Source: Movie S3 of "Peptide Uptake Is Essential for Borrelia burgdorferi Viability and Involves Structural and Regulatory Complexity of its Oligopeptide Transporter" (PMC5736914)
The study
The authors study how the Lyme disease spirochete takes up peptides. They made a conditional mutant (BbAG132, the "NBD mutant") in which oppDF, the ATP-hydrolysing part that powers the transporter, is expressed only when IPTG is added. They compare growth, shape and movement with and without IPTG.

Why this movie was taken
It is one of three motility movies; Movie S1 shows the wild type, and S2 and S3 show the mutant starved of peptides by withholding IPTG. Live spirochetes in BSK-II culture medium are filmed by dark-field microscopy with a 40x objective (magnification x400). There is no fluorescent marker: bright means scattered light. Single panel, 20 frames, stated as 0.13775 s per frame and 2.755 s in total; playback rate was altered afterwards. No clock or scale bar is visible. Days without IPTG are not stated for this movie. The large bright object at lower left is not identified.

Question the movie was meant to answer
What shape does the mutant spirochete have without IPTG, and does it move, and if so how and along which parts of its length?

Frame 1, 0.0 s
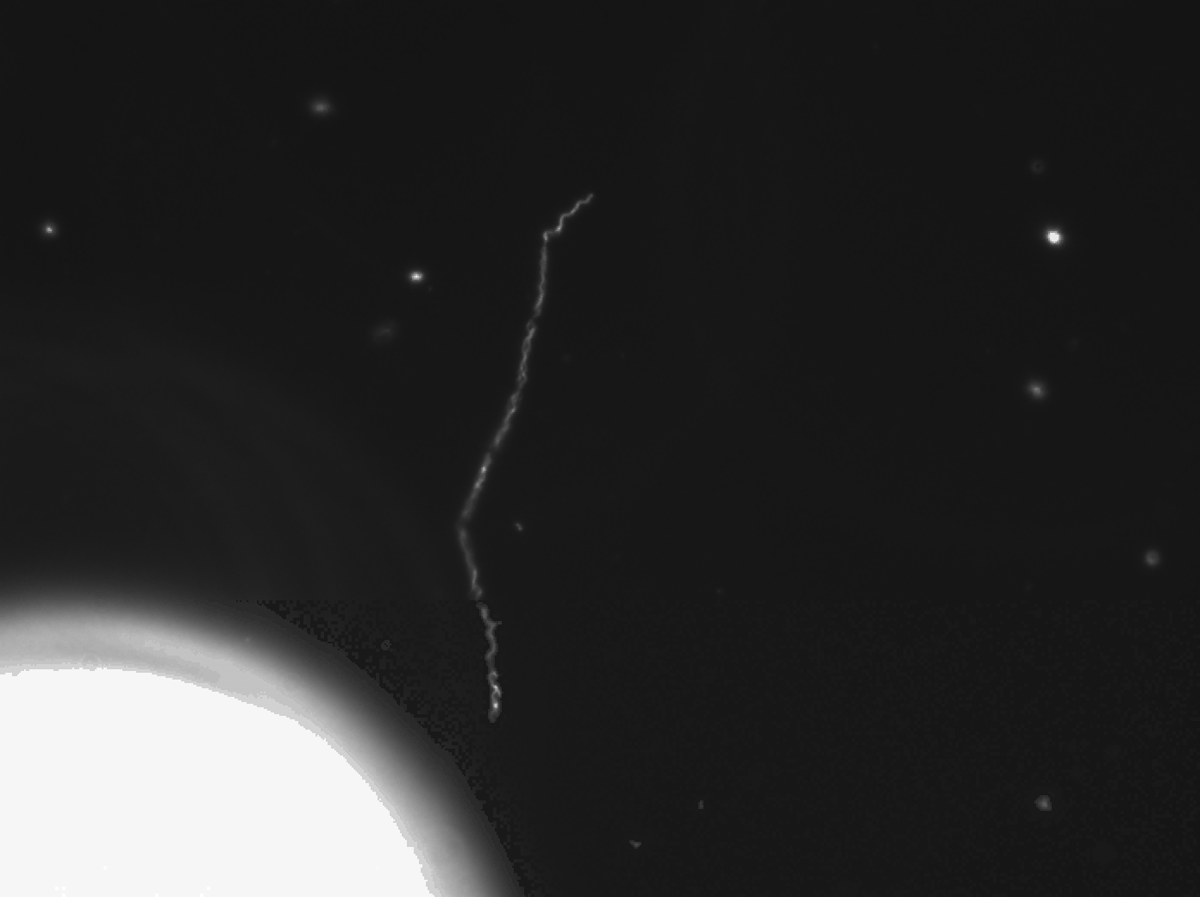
A single *Borrelia burgdorferi* mutant lies extended in the medium, a thin, very elongated filament bent at two places. In this species, bundles of flagella are anchored near both poles and wrap the cell cylinder inside the periplasm. Their rotary motors bend the cylinder into a travelling wave, and a run requires the two polar sets to be coordinated. The spirochete imports its amino acids, largely as peptides: OppA proteins bind them, OppB and OppC form the channel, and OppD and OppF hydrolyse ATP to drive uptake. Without IPTG, this mutant should lose that power supply, and the movie asks what shape and motility remain.

Seven short dim gaps divide the filament into eight segments of nearly equal length, and both main bends lie at gaps. The wild-type cell in Movie S1, filmed at the same magnification, is about one-fifth as long and lacks such gaps. *B. burgdorferi* grows at mid-cell and quarter positions that become division sites (PMC13393453), so the regular spacing suggests growth without completed separation. However, septa could not be seen in elongated Opp-starved cells (PMC12830385), so gaps between flagellar bundles are an alternative. The short end segment has a clear zigzag, whereas the middle looks braided, as the wild type does while travelling, probably because the wave moves during the exposure. One frame cannot show movement.

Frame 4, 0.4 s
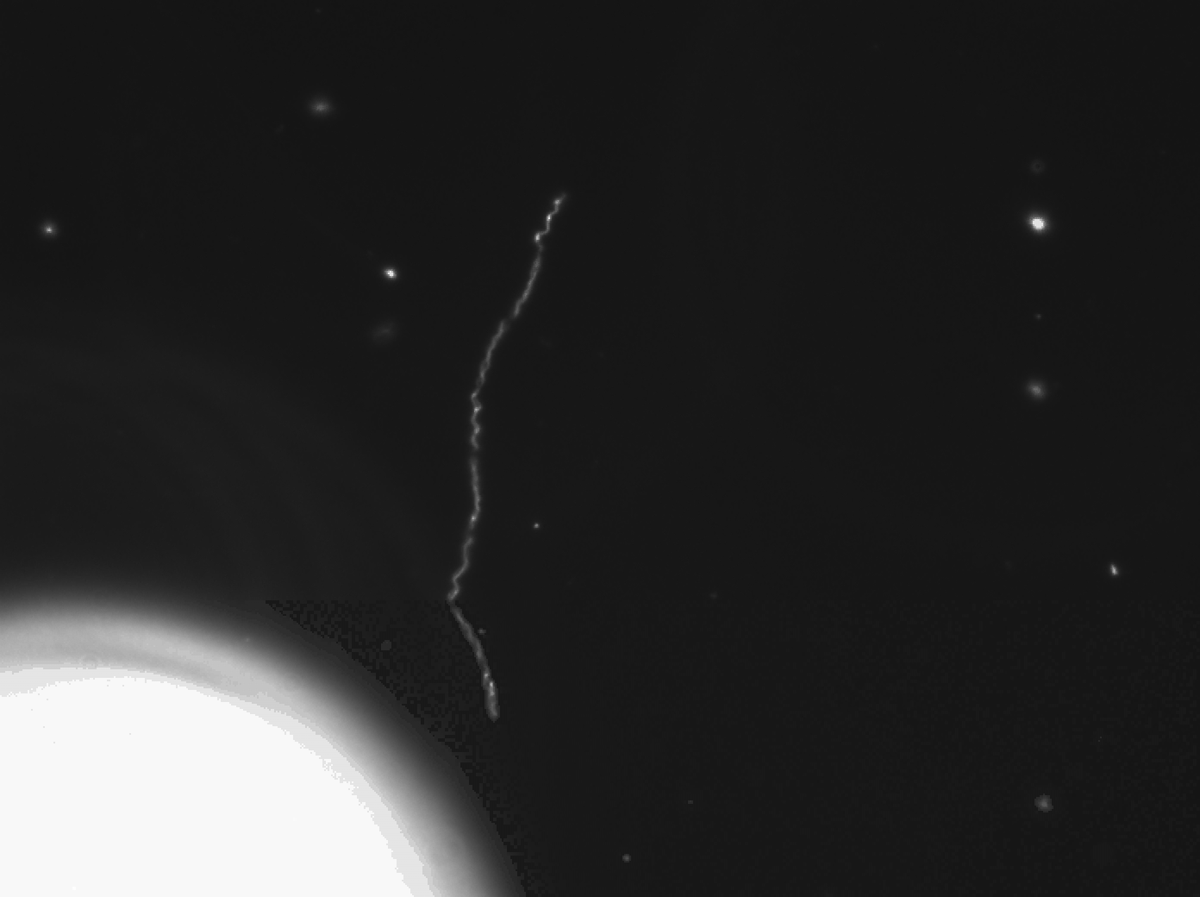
The starved mutant still flexes along most of its length, but its two ends have not yet moved forward together. The short end segment swings from a sharp angle into near alignment with the body, keeping its zigzag and pivoting at the first dim gap, so that junction could be a persistent flexible site. The bend in the half nearer the bright object opens while others form, first at the mid-body gap and then at a gap nearer that object, where an image seam exaggerates it. Each bend sits at one of the regular gaps, so the gaps probably act as a row of joints rather than one bend wandering along the cell.

The middle sweeps sideways and the segment just on the free-end side of mid-body becomes more zigzag, while the pole nearest the bright object stays in place, perhaps tethered. Ion-driven flagellar motors could produce these local waves without the poles being coordinated for a run. Several free particles drift the same way as the middle, and one beside the half nearer the object moves the opposite way along with the body next to it, so fluid movement may contribute to the sweep. At 0.4 s it is too early to rule out swimming.

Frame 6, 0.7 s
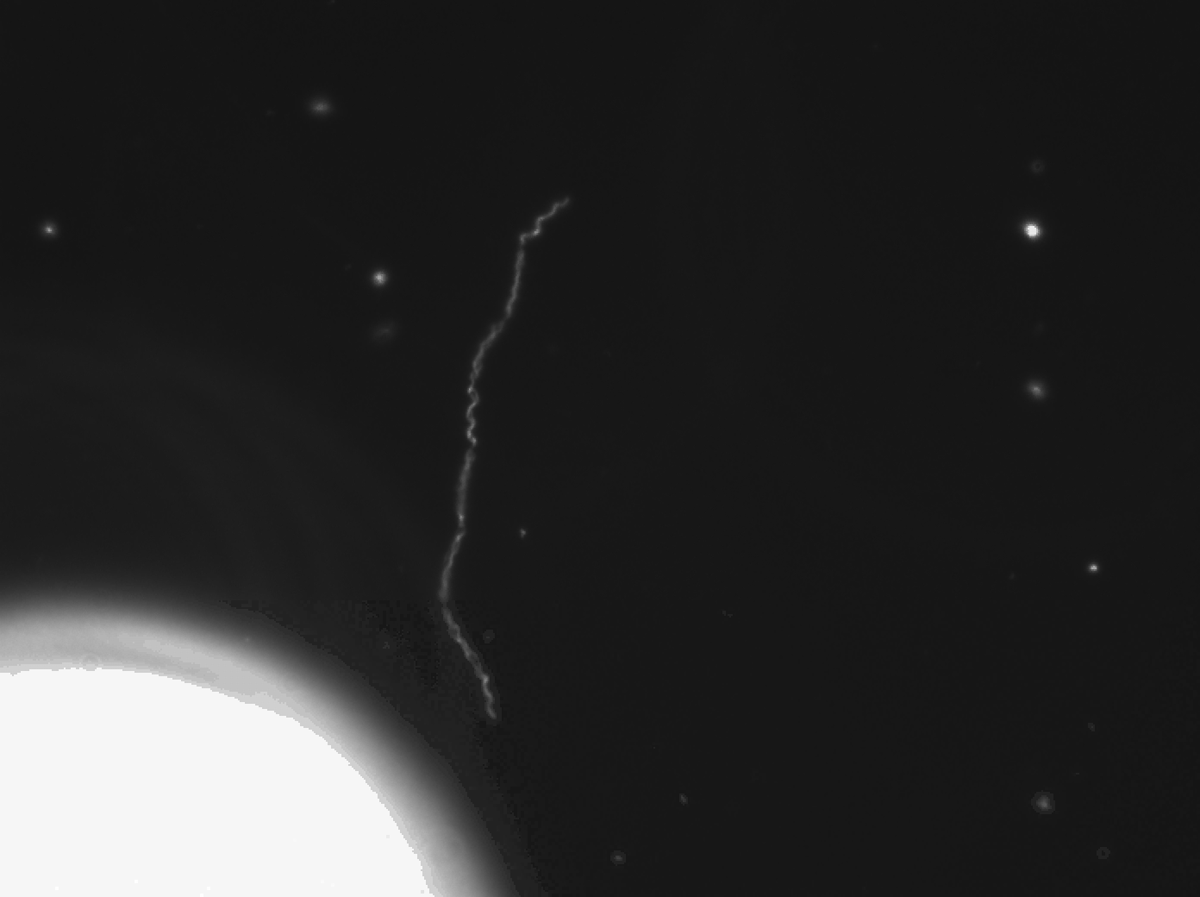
The starved mutant keeps bending, but it still makes no run: both ends stay almost where they were while the body between them shifts sideways. The short end segment, nearly aligned with the body at 0.4 s, is sharply angled again at the same junction and keeps its zigzag. A repeated fold and release there strengthens the case for a persistent flexible site, perhaps an incomplete division site or a junction between two cells. The frame between these views is blank, so the speed of this fold is unknown.

The zigzag already forming on the free-end side of mid-body is now deeper. It fills one segment and stops at the dim gap on each side, with straighter segments beyond. Flagellar motors probably bend this segment with some independence from its neighbours, and in an overlong cell some could lie at new poles forming inside the filament, but dark field cannot show them. The bend nearer the bright object remains at its gap as a smooth curve with little image seam, so it is real bending. Free particles drift the same way as the body, so flow probably explains part of its sideways shift, but not the localized zigzag. These widely spaced views do not reveal the wave's direction.

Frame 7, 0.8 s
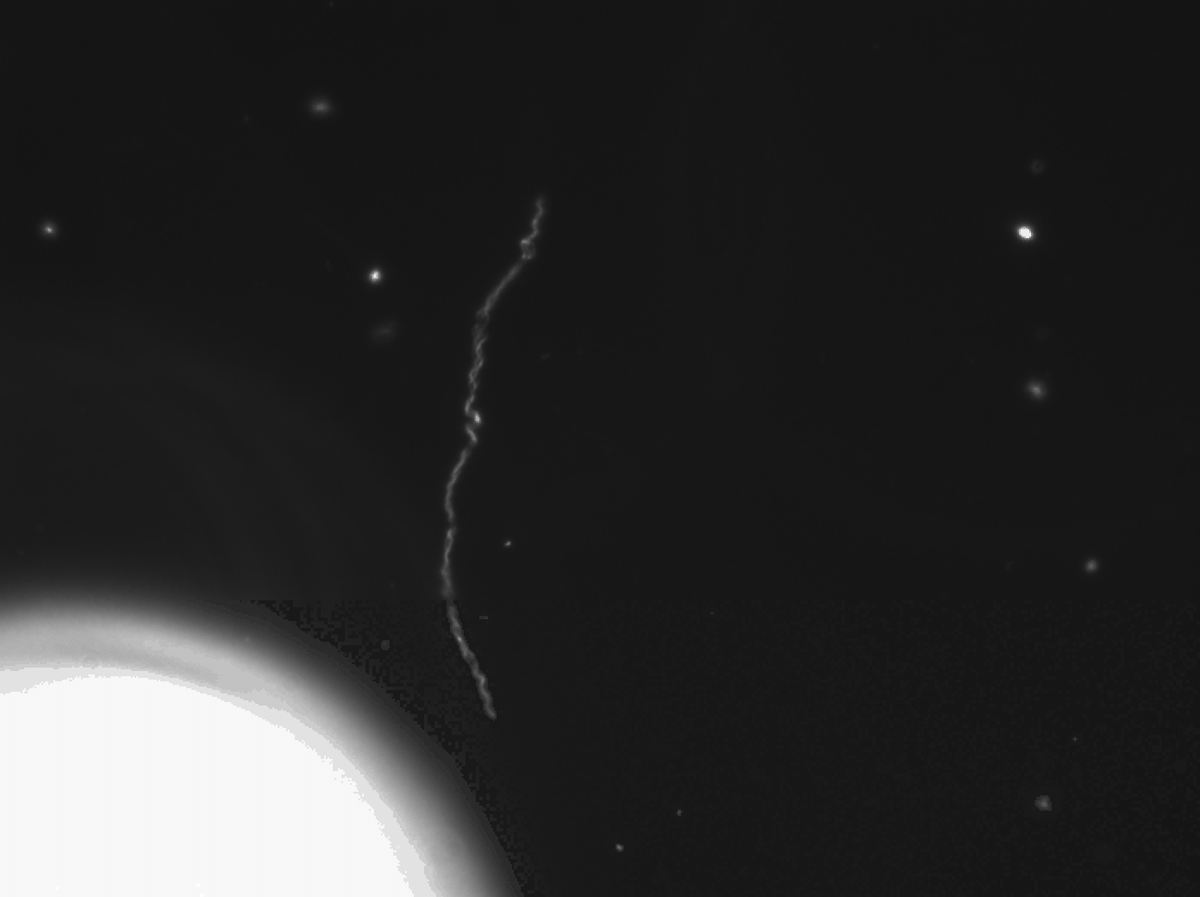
The starved mutant still bends in separate places without making a run. In a single frame interval, about 0.14 s, its short end segment swings from a sharp angle to near alignment with the body, much as at 0.4 s. Such fast, repeated folding suggests that motors there are still powered, and it supports a lasting flexible junction.

Midway along, the deep zigzag stays in the same segment but tightens into a sharp kink with a bright point, where the cell probably crosses or turns along the line of sight. The kink lies inside the segment, not at either of the dim gaps that bound it, so it is more likely a steep wave, perhaps where opposing waves meet, than a hinge at a gap. In this species waves can beat several times a second, so this frame rate cannot separate a standing wave from a travelling one.

The body shifts sideways on either side of this segment, which barely moves. The free tip swings farther than any nearby particle drifts, so flow alone is an unlikely cause of the shape change. The pole nearest the bright object again holds its place, and the bend near it broadens.

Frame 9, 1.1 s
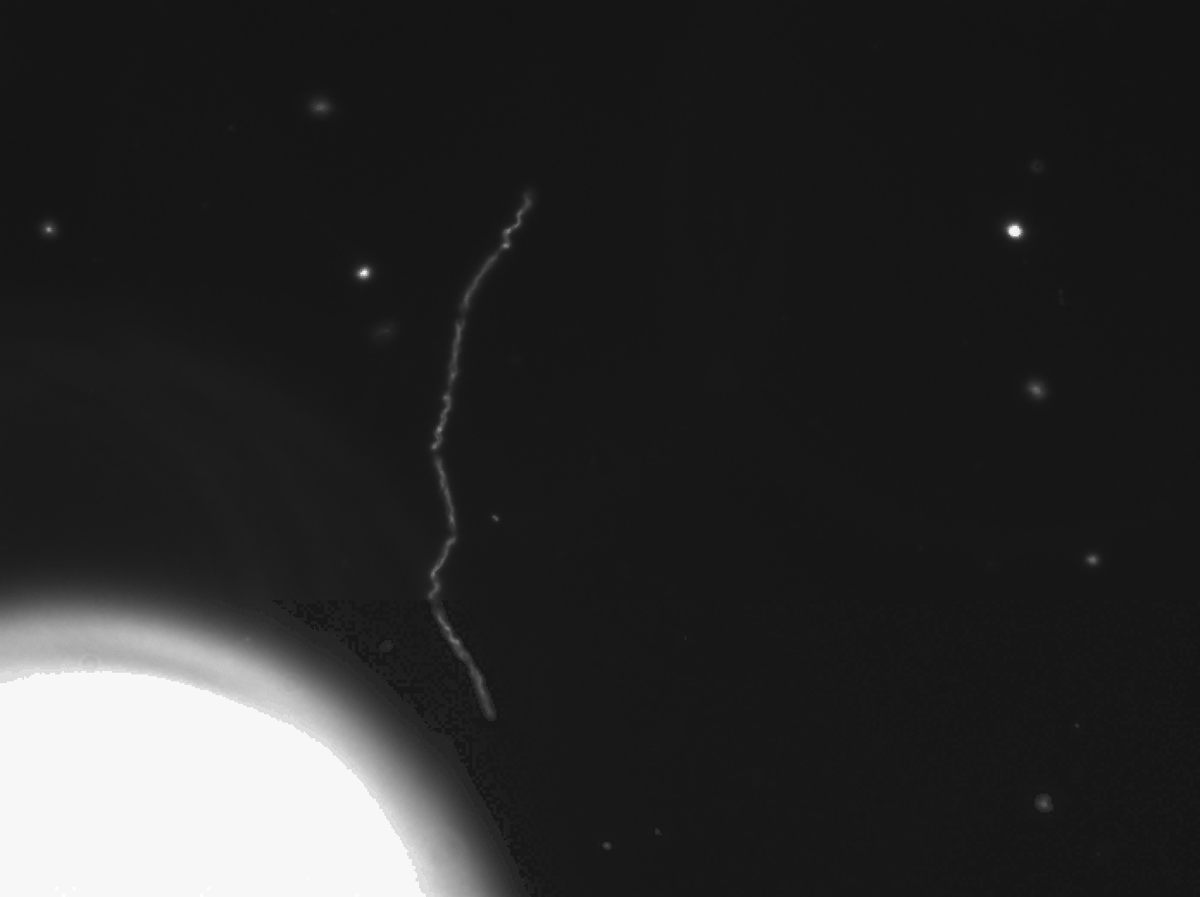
The starved mutant keeps bending in several places, and its body changes from straight to crooked within one frame interval, still without a run. The tight mid-body kink first becomes a small hook, then is gone by 1.1 s, when a shallow angle forms at the dim gap next to it. A fixed fold is therefore unlikely. The steep wave inside the segment relaxes and the adjoining gap bends, as changing torque from flagella on either side could make it do.

As the hook forms, the stretches beside it straighten and a sharp step appears at the last gap before the pole closest to the bright object. That step is then gone, and two bends lie farther toward the middle, at the next two gaps. A wave could have passed inward from that pole, but separate bending at successive gaps looks the same at this frame rate and fits the positions better.

That pole still holds its place. The opposite end keeps its zigzag and shifts sideways about as far as the drifting particles, so its displacement needs no propulsion. The active bending is not producing visible net swimming.

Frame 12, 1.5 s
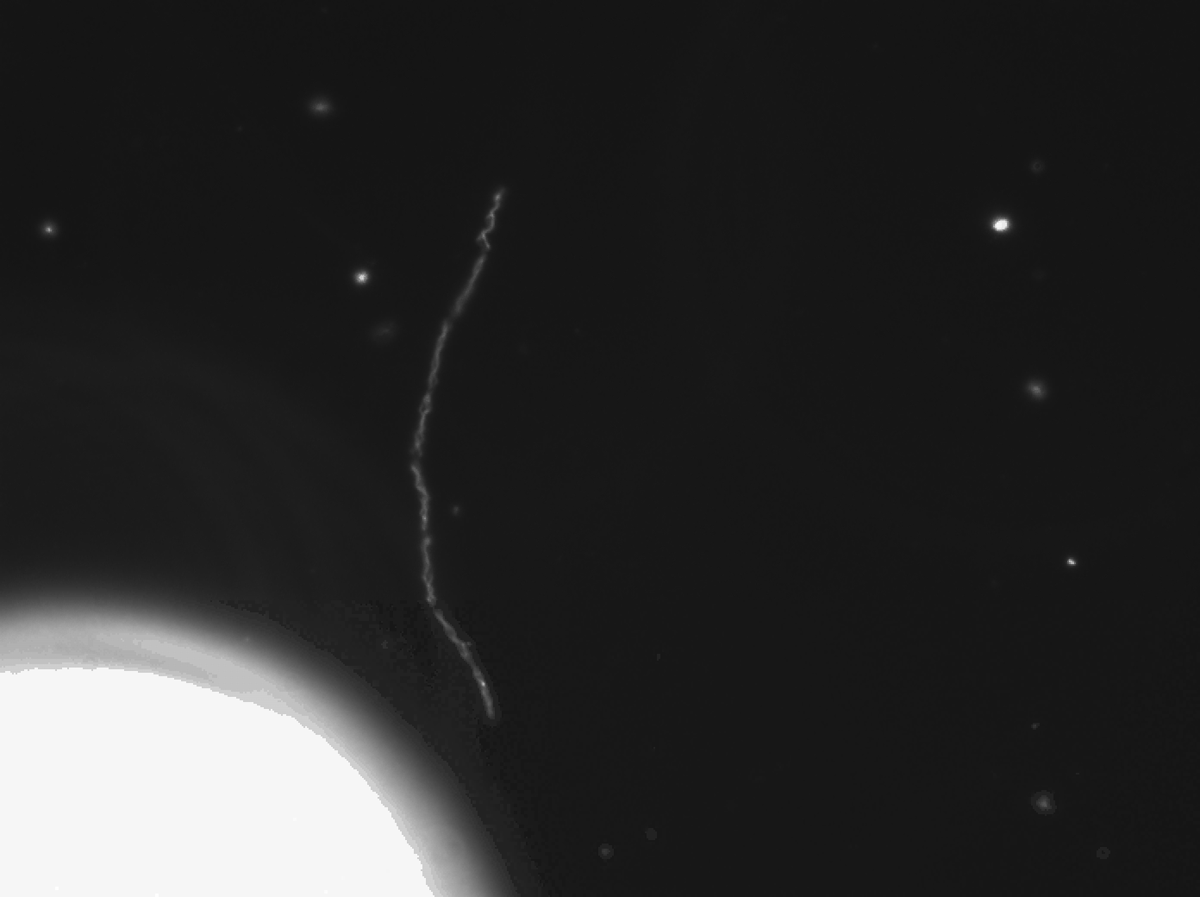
The starved mutant keeps flexing, but at recurring places along the body and still without a run. The two bends nearer the bright object ease within one frame interval. By 1.4 s the mid-body gap is bent again, at the same point along the cell as at 1.1 s, and by 1.5 s it softens. This weakens my idea of a wave travelling from the anchored pole and favours a local flexible site.

The mid-body gap is as dim when nearly straight as when bent, and the other six gaps also stay dim at their own fixed points. Turns out of focus or nodes of a moving wave should shift along the cell, so these are probably lasting structures: narrowings at unfinished divisions, junctions between cells, or breaks between flagellar bundles. Zigzag stays on the free-end side of the mid-body gap until 1.5 s, when it also appears beyond it, so the two sides are probably driven partly independently.

The end segment, aligned at 1.1 s, folds again by 1.2 s, holds that angle at 1.4 s, then swings into line through a small hook at its junction. The free end and the middle shift sideways with drifting particles, while the opposite pole stays put.

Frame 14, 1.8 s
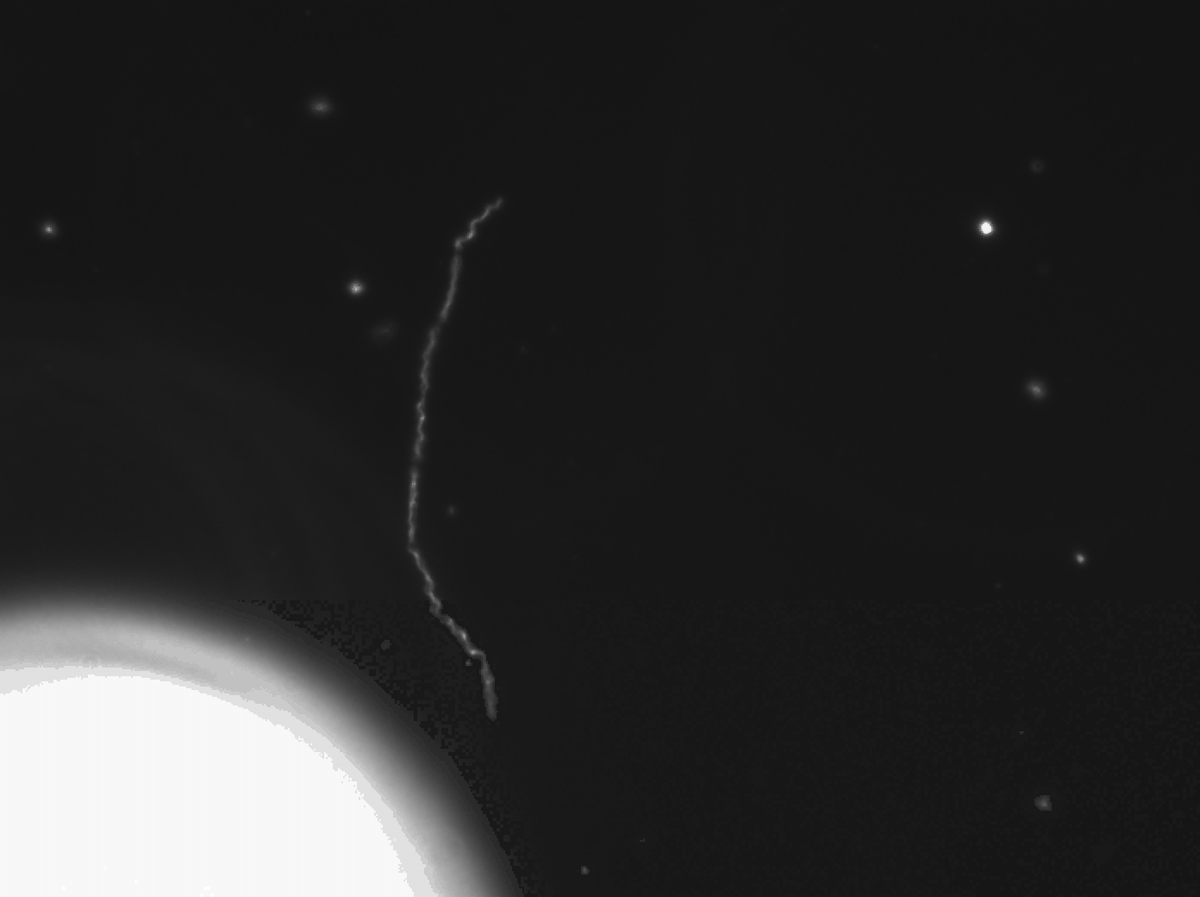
The starved mutant refolds its end segment and moves its main bend, but still makes no run. In one frame interval the segment goes from aligned to sharply angled, then holds that angle. Its tip barely moves while the junction shifts sideways, by more than the neighbouring particles do, so drift alone cannot explain the fold. Flagellar torque on one or both sides of the junction probably drives it.

The mid-body gap straightens, and by 1.8 s a sharper bend has formed at the next gap toward the held pole. A step also appears at the last gap beside that pole and stays in place. This half therefore bends at several of its gaps rather than at one hinge. A wave remains possible, although the fixed step does not show one travelling inward.

The mid-body gap persists where the body is now straight, as do the others, which argues against a turn out of focus and fits narrowings or junctions. Particles now drift in different directions, while both tips stay nearly in place.

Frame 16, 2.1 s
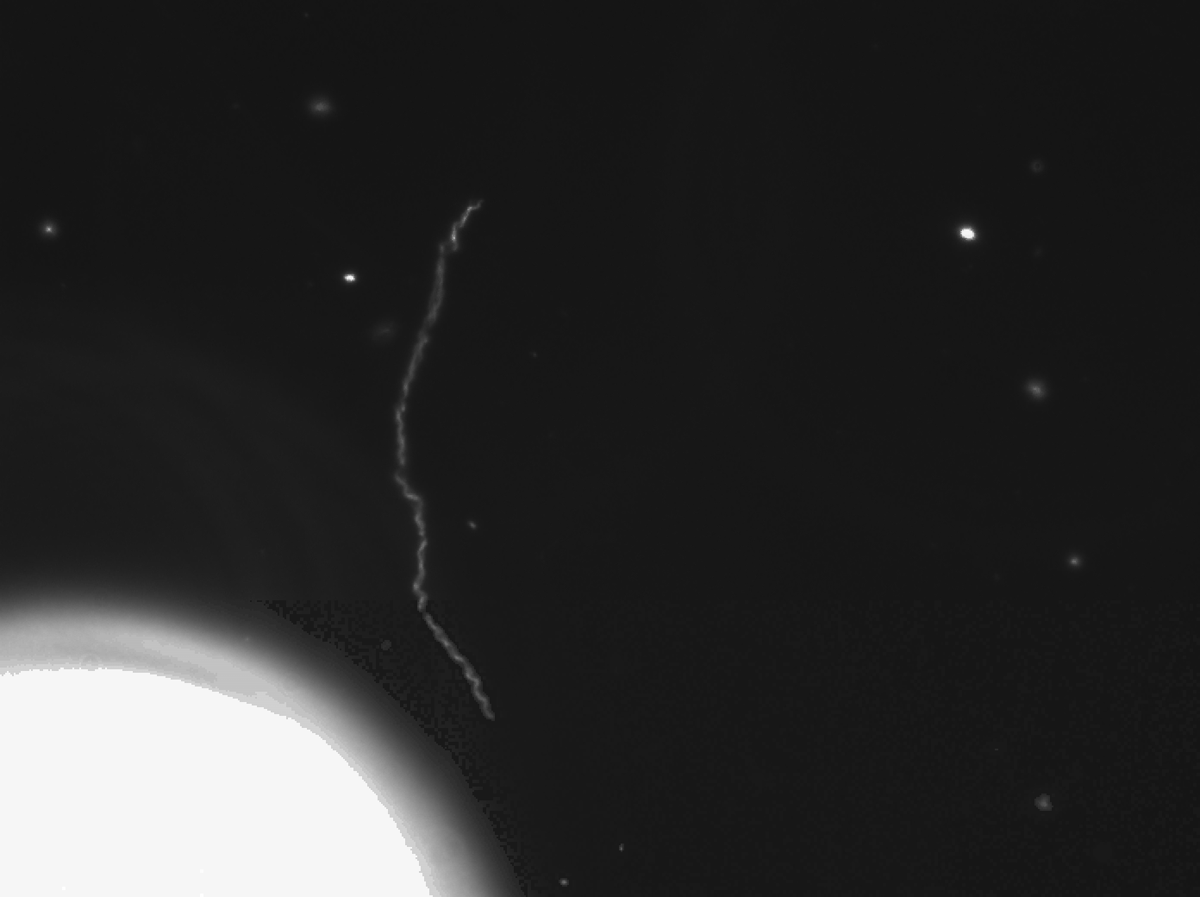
The starved mutant redistributes its bends within one frame interval, still without a run. The step beside the held pole flattens and the bend next to mid-body toward that pole opens, while a sharp bend forms again at the mid-body gap. By 2.1 s this has softened into a short step just beyond the gap, with a second bend at a gap closer to the held pole and zigzag between them. The repeated return of bending to the same gaps favours a series of flexible sites. Bends passing inward from the held pole cannot be excluded, because the mid-body bend spreads slightly and the frames are far apart.

The end segment swings into line and then partly refolds through a small hook, again at its junction, so torque is probably still reaching it. The free end shifts sideways as some particles do. Mid-body moves the same way, but the stretch just beyond it moves the opposite way, together with the particle beside it. Local flow could therefore carry part of that stretch, and the repeated fold of the end segment is the firmer evidence of powered bending. The opposite pole stays in place, consistent with tethering or with poorly coordinated, cancelling thrust.

